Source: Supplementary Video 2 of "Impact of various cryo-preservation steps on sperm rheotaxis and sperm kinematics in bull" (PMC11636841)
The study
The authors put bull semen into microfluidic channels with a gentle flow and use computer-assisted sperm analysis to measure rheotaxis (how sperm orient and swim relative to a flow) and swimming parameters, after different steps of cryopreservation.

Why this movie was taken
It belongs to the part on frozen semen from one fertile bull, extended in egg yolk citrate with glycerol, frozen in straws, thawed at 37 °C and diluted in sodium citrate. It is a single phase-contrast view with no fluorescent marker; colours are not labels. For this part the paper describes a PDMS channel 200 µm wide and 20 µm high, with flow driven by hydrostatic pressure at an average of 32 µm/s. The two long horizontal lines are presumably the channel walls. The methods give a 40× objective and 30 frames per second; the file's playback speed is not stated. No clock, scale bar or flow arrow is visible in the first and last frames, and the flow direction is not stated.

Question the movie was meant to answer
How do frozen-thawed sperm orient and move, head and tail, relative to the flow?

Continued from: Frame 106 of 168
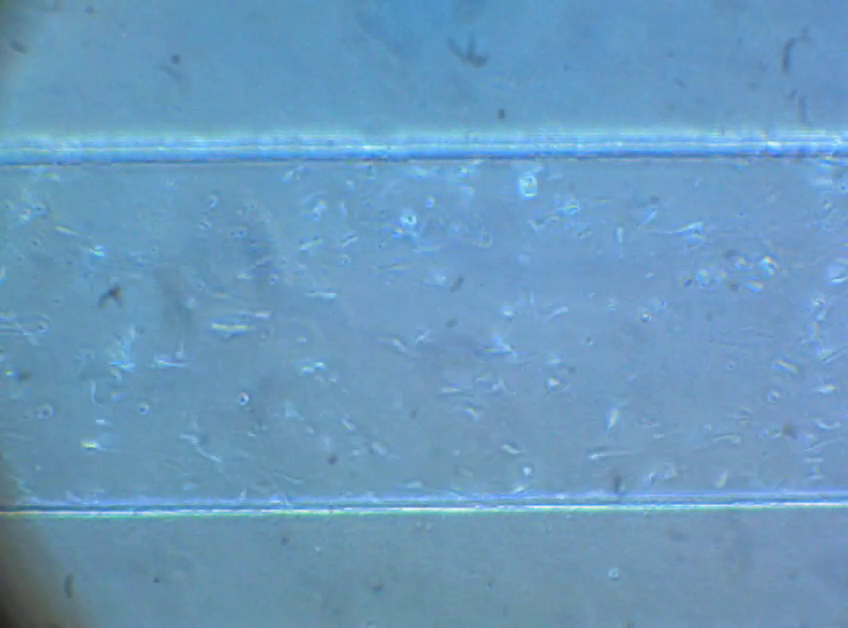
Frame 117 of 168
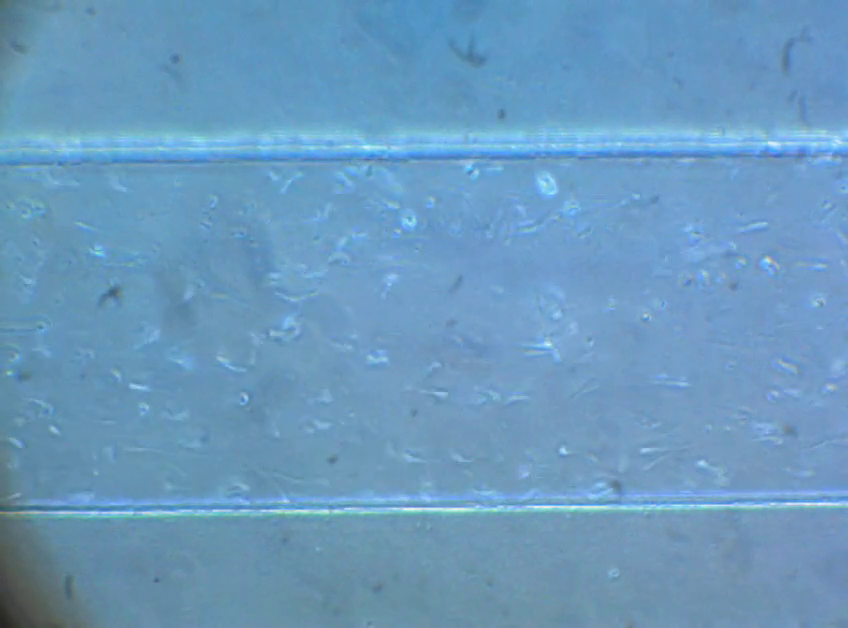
The sample stays divided: drifters tumble downstream while swimmers advance. The sperm against the upper wall gains about another 32 µm, the one in the upper half about 31 µm, and two newcomers in the lower half about 27 µm each. Long, steady runs like these are what rheotaxis would look like, although their heads cannot be told from their tails.

The lengthwise alignment of drifters described last time proves brief. The bar-shaped object left of mid-channel, probably more than one cell, holds its angle at first, then collapses into a compact, looped shape while drifting about 30 µm. Elongated bodies in shear are expected to linger along the flow and then flip, so this favours tumbling over steering.

Near mid-width, a V-shaped sperm, or two touching cells, closes and then stretches obliquely, covering only about 20 µm, whereas a compact group behind it goes about 38 µm. Farther downstream, a bright shape spreads into several arms, which could be clumped cells or overlap. The rounded body near the upper wall moves about 11 µm and tilts again, as shear predicts.

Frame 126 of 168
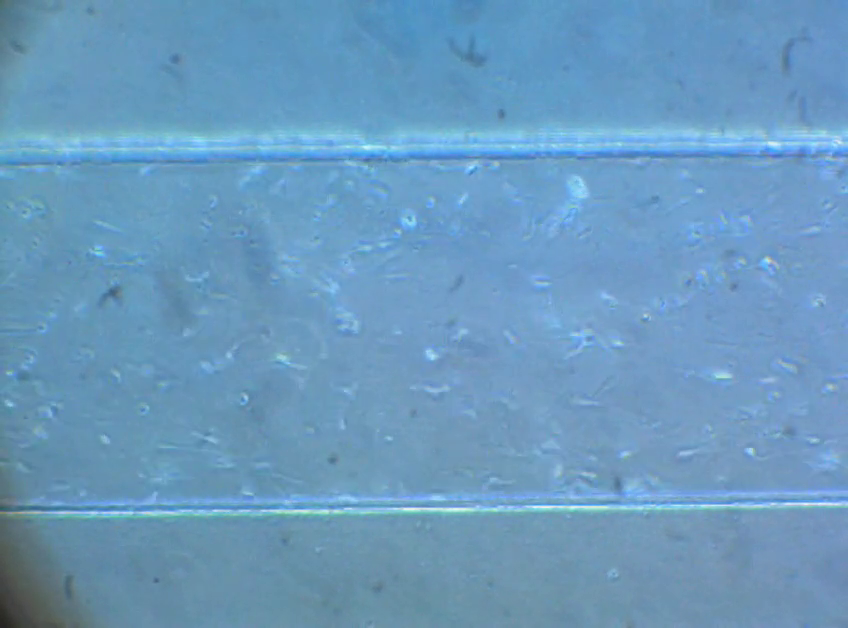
Flow is now clearly faster, and swimmers still beat it near surfaces. The rounded bright body, still some 18 µm from the upper wall, covers about 18 µm, or 60 µm/s in real time, about twice its earlier pace. Upstream, the upper-wall swimmer gains about 28 µm, another along that wall about 30 µm and one near the lower wall about 35 µm.

Some drifters appear to travel as clumps. The many-armed shape near mid-width stays together for about 22 µm while its arms rearrange from mostly lengthwise to star-like, which favours several joined cells over the chance overlap I considered earlier. Damaged or sticky membranes after thawing could promote clumping, though the movie cannot show this. The looped group behind it keeps its compact form for about 32 µm, while the group ahead shrinks to a bright spot over about 31 µm, roughly 100 µm/s in real time.

Just below mid-width, what seems to be one sperm or a close pair hardly moves over the last few frames, while changing from two slivers to a lengthwise bar. Thrust balancing the flow could do this, as could brief adhesion.

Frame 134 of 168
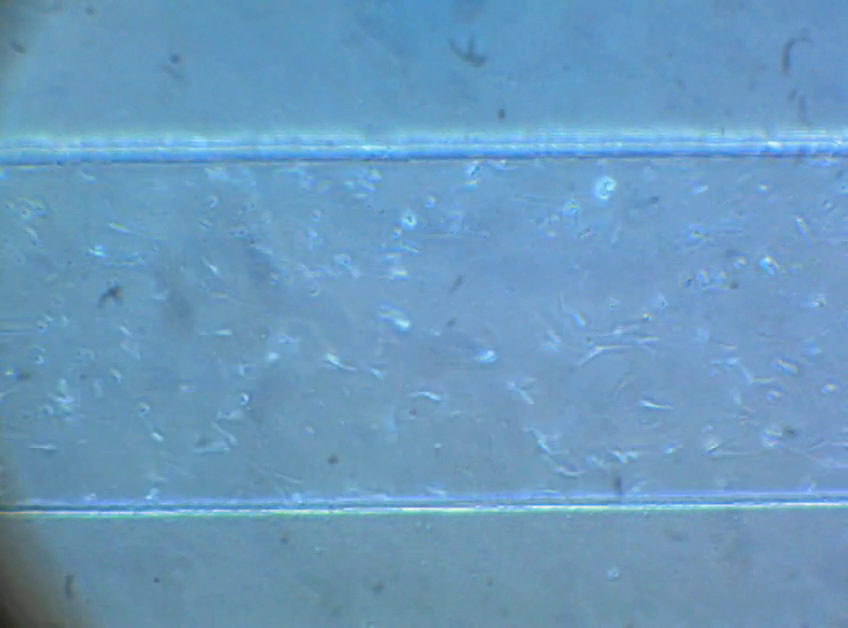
Sperm now show the full range between advance and drift. Along the upper wall two swimmers gain about 21 and 29 µm against the flow, while mid-channel cells are carried about 28–40 µm the other way.

In between, one cell just below mid-width holds its place throughout, within a few micrometres. Its outline keeps changing between a wavy bar and a shallow arc. A passive, freely suspended cell should have been swept along, so it is either swimming just hard enough to cancel slow near-surface flow, or lightly stuck with a beating tail. Its head remains ambiguous.

The bright spot ahead of the looped group travels about 31 µm at a steady pace. A thin process first appears downstream of it, then the faint extension trails upstream. That reversal without a change in speed suggests tumbling through the depth of the channel, and not directed turning. The many-armed clump stretches into parallel lengthwise strands, then branches again while moving only about 20 µm, which supports joined cells being pulled and turned by shear.

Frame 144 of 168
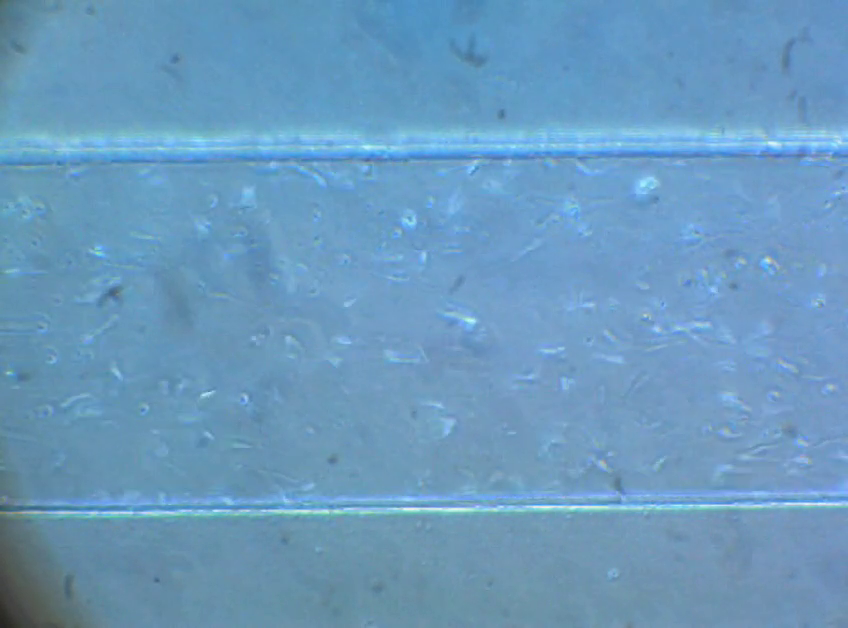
The stronger current persists, and so do the wall swimmers. Two sperm against the upper wall gain about 30 and 40 µm, and one near the lower wall about 40 µm, the fastest at about 120 µm/s in real time. Bull sperm swam at about 70 µm/s in still, low-viscosity medium in other work (PMC4031982), so these are vigorous cells or playback is faster than real time.

Midway across, the looped group and the bright cell ahead of it each travel about 38 µm downstream, keeping their spacing while drawing out into mainly lengthwise bars. That is about 115 µm/s, against 80–90 µm/s for the fastest cells early on. Their matched speeds fit passive transport, so their alignment need not involve steering. The many-armed clump mostly stays as lengthwise strands and covers about 32 µm, so it now lags less.

The cell holding its place below mid-width, if I follow it correctly, drifts only about 10 µm but becomes boxy, then fan-shaped. A single sperm should not look so broad, so others have probably joined or overlapped it, perhaps while tethered to the surface.

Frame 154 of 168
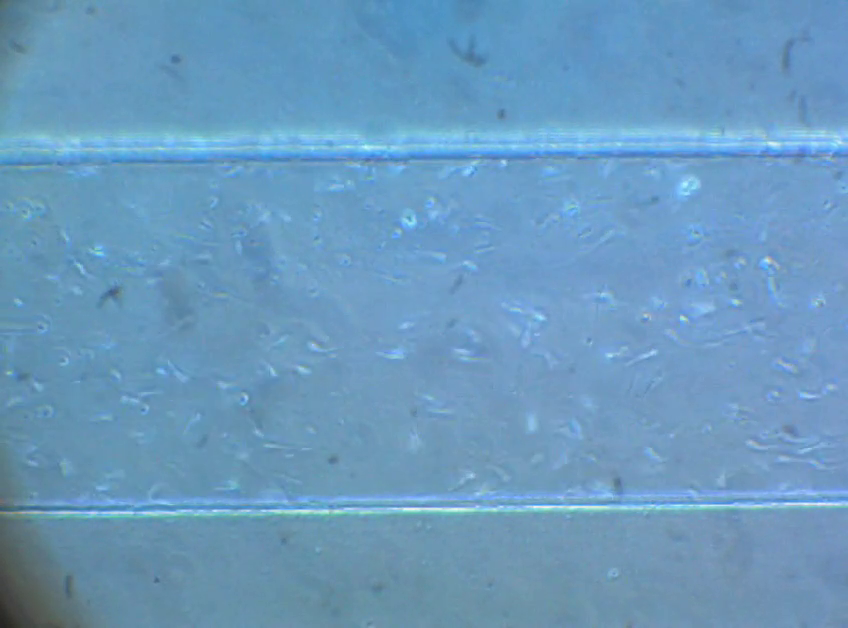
Fast drift in the middle and upstream headway beside the walls continue side by side. One sperm near the lower wall gains about 38 µm, and others near both walls about 26–31 µm. One that began beside the lower wall keeps advancing, about 31 µm, as it angles into the channel.

The bright cell near mid-width, the bar trailing it and an oblique sperm in the upper half are each carried about 38 µm downstream, or 115 µm/s in real time. The oblique sperm keeps its angle, whereas a steep, rod-like one below mid-width covers only about 10 µm, also without turning. Slow travel again brings no upstream alignment, so depth or surface drag explains that lag better than steering.

Farther downstream, a lengthwise cell goes about 37 µm and closes on another that covers roughly 20 µm, until they lie almost end to end. Such encounters could promote clumping, but overlap at different depths would look the same. The many-armed clump spreads into a fan and separate long strands, perhaps starting to come apart. The fan-shaped mass below mid-width can no longer be identified, which weakens my tethering reading.

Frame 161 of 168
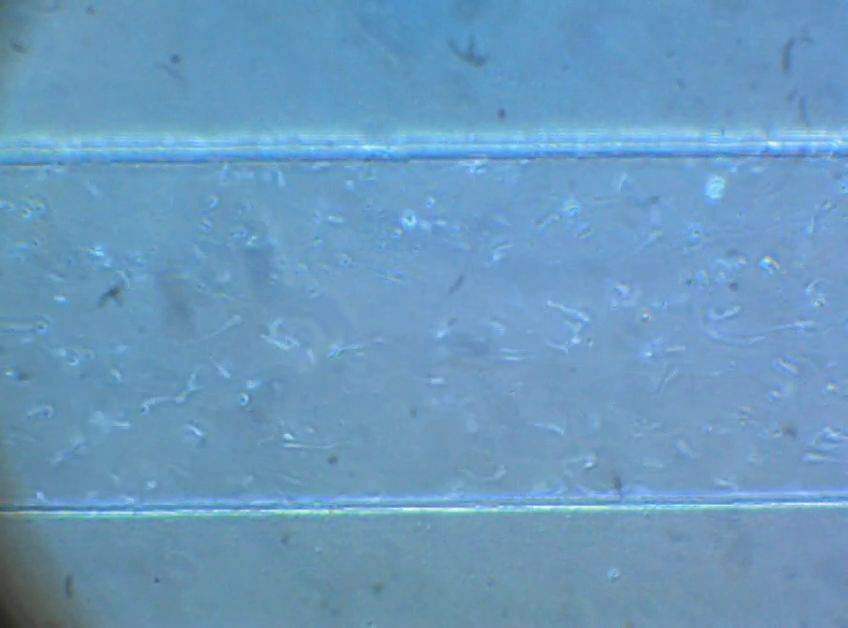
Wall swimmers still make headway against the faster current. Two near the lower wall gain about 20 and 29 µm, and one against the upper wall about 20 µm. The rounded bright body some 18 µm from that wall is carried about 16 µm the other way, near 70 µm/s in real time, so its faster drift is sustained.

An oblique sperm and its crosswise partner right of mid-channel travel about 26 µm together, opening into a chevron, as joined cells turned by shear might. In the lower half, a lengthwise sperm keeps its bright end, probably the head, upstream and its thin tail downstream, yet loses about 15 µm: posture without headway. Cells like this and the wall swimmers may differ in thrust, in local flow, or in both.

A star-like shape near mid-width covers only about 10 µm while becoming a bar, then a hook, through beating or tumbling. The many-armed clump draws into a long curved strand that still appears connected, weakening my suggestion that it was coming apart.

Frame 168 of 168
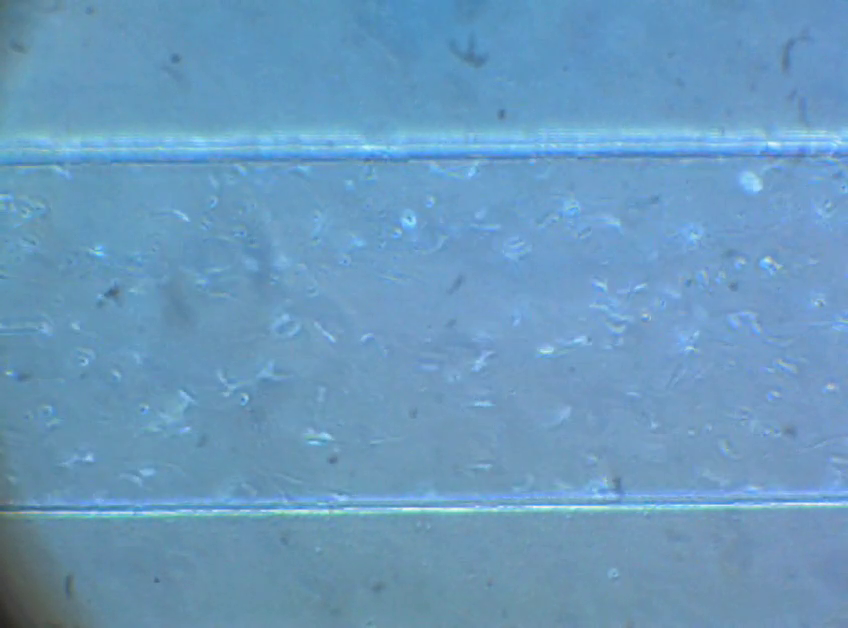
The current carries mid-channel sperm downstream to the end, while at least one near the lower wall still gains about 17 µm upstream. The rounded bright body covers about 22 µm, over 90 µm/s in real time, and rotates as it goes. It lies no farther from the upper wall than before, so faster flow, or a shift in depth, must carry it.

Right of mid-channel, the chevron travels about 22 µm as neighbouring strands crowd around it, from joining or overlap. Just below, a cell keeps its bright end upstream while losing a similar distance; the strand ahead of it may be a neighbour, so its heading is uncertain. The lower-half head-upstream sperm loses about 12 µm and becomes compact, its tail no longer visible, so the posture seems neither secure nor propulsive in that cell.

Across the movie, the sperm behave as two groups. Most drift and tumble, some facing upstream without headway. A motile minority swims upstream, chiefly along the side walls and less often across the middle, so sustained upstream movement did survive freezing and thawing, though which end leads is rarely legible.

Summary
In other work, shear near a surface swings a sperm's tail downstream and points its head upstream, and bull sperm then swim upstream along channel walls (PMC4031982). Here, in about 5.6 s if playback is real time, the thawed sperm split in two. Most drifted rightward at mixed headings from the start. A motile minority moved upstream throughout, at a median of about 65 µm/s over the ground and up to about 120, some for more than 100 µm (one along the upper wall for about 147 µm, frames 94–145). Within 10 µm of a side wall, 27 of 32 moving tracks ran upstream; more than 20 µm away, about 30 of 320 did. By frame 42 (1.4 s), three sperm farther in clearly faced upstream with tails trailing, yet slipped backward. The current strengthened from about frame 90 (3 s): typical mid-channel drift rose from 60–70 to 105–120 µm/s by frames 125–140. The rounded bright body left the upper wall by about frame 65 without speeding up, then roughly doubled its speed from frame 117. Wall swimmers kept their pace.

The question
The movie answers this partly. Frozen-thawed sperm do move upstream, mainly beside the walls, where fluid is slow and where bull sperm gather even without flow (PMC4876399). Most others are carried downstream whatever their heading. Where head and tail are legible, two relations appear: head upstream but carried backward (frames 20–76, especially 42; two of these may be joined by their tails), and head-first downstream (frames 62–76). The authors describe this video as abnormal positive rheotaxis in a backward direction. The head-upstream cells that lose ground fit one reading of that phrase. Tail-first upstream swimming would be another, but heads and tails of the upstream movers are rarely legible, so the movie does not decide. Upstream movement could also partly reflect wall-following, since flow was never stopped. Inferred flow direction, unknown depth and uncertain playback speed limit the numbers, and there is no fresh-semen comparison to isolate freezing damage.

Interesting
The side walls act as upstream lanes. Slow fluid and surface trapping probably let sperm advance there that would lose ground midway, and the faster flow after frame 90 did not stop them. Confidence is high for the pattern, moderate for the cause. Test: count tracks by distance from the wall with flow stopped, stepped and reversed, using beads to map local flow.

Some sperm may travel as clumps. Two tails kept converging (frames 42–76), and a many-armed shape moved together (frames 117–161). Sticky membranes after thawing, or extender residue, could join cells and disturb their orientation. Confidence is moderate for the clump, lower for the pair. Test: membrane-integrity staining with imaging at several depths, comparing fresh and thawed semen.

A sperm just below mid-width held its place while its outline kept changing and neighbours passed (frames 126–134), and a crosswise one beside a stuck cluster nearly stopped, then moved on (frames 42–62). Swimming balanced against the flow and brief adhesion look alike here. Confidence in either is low. Test: coated against uncoated channels, with immobilised sperm as controls.

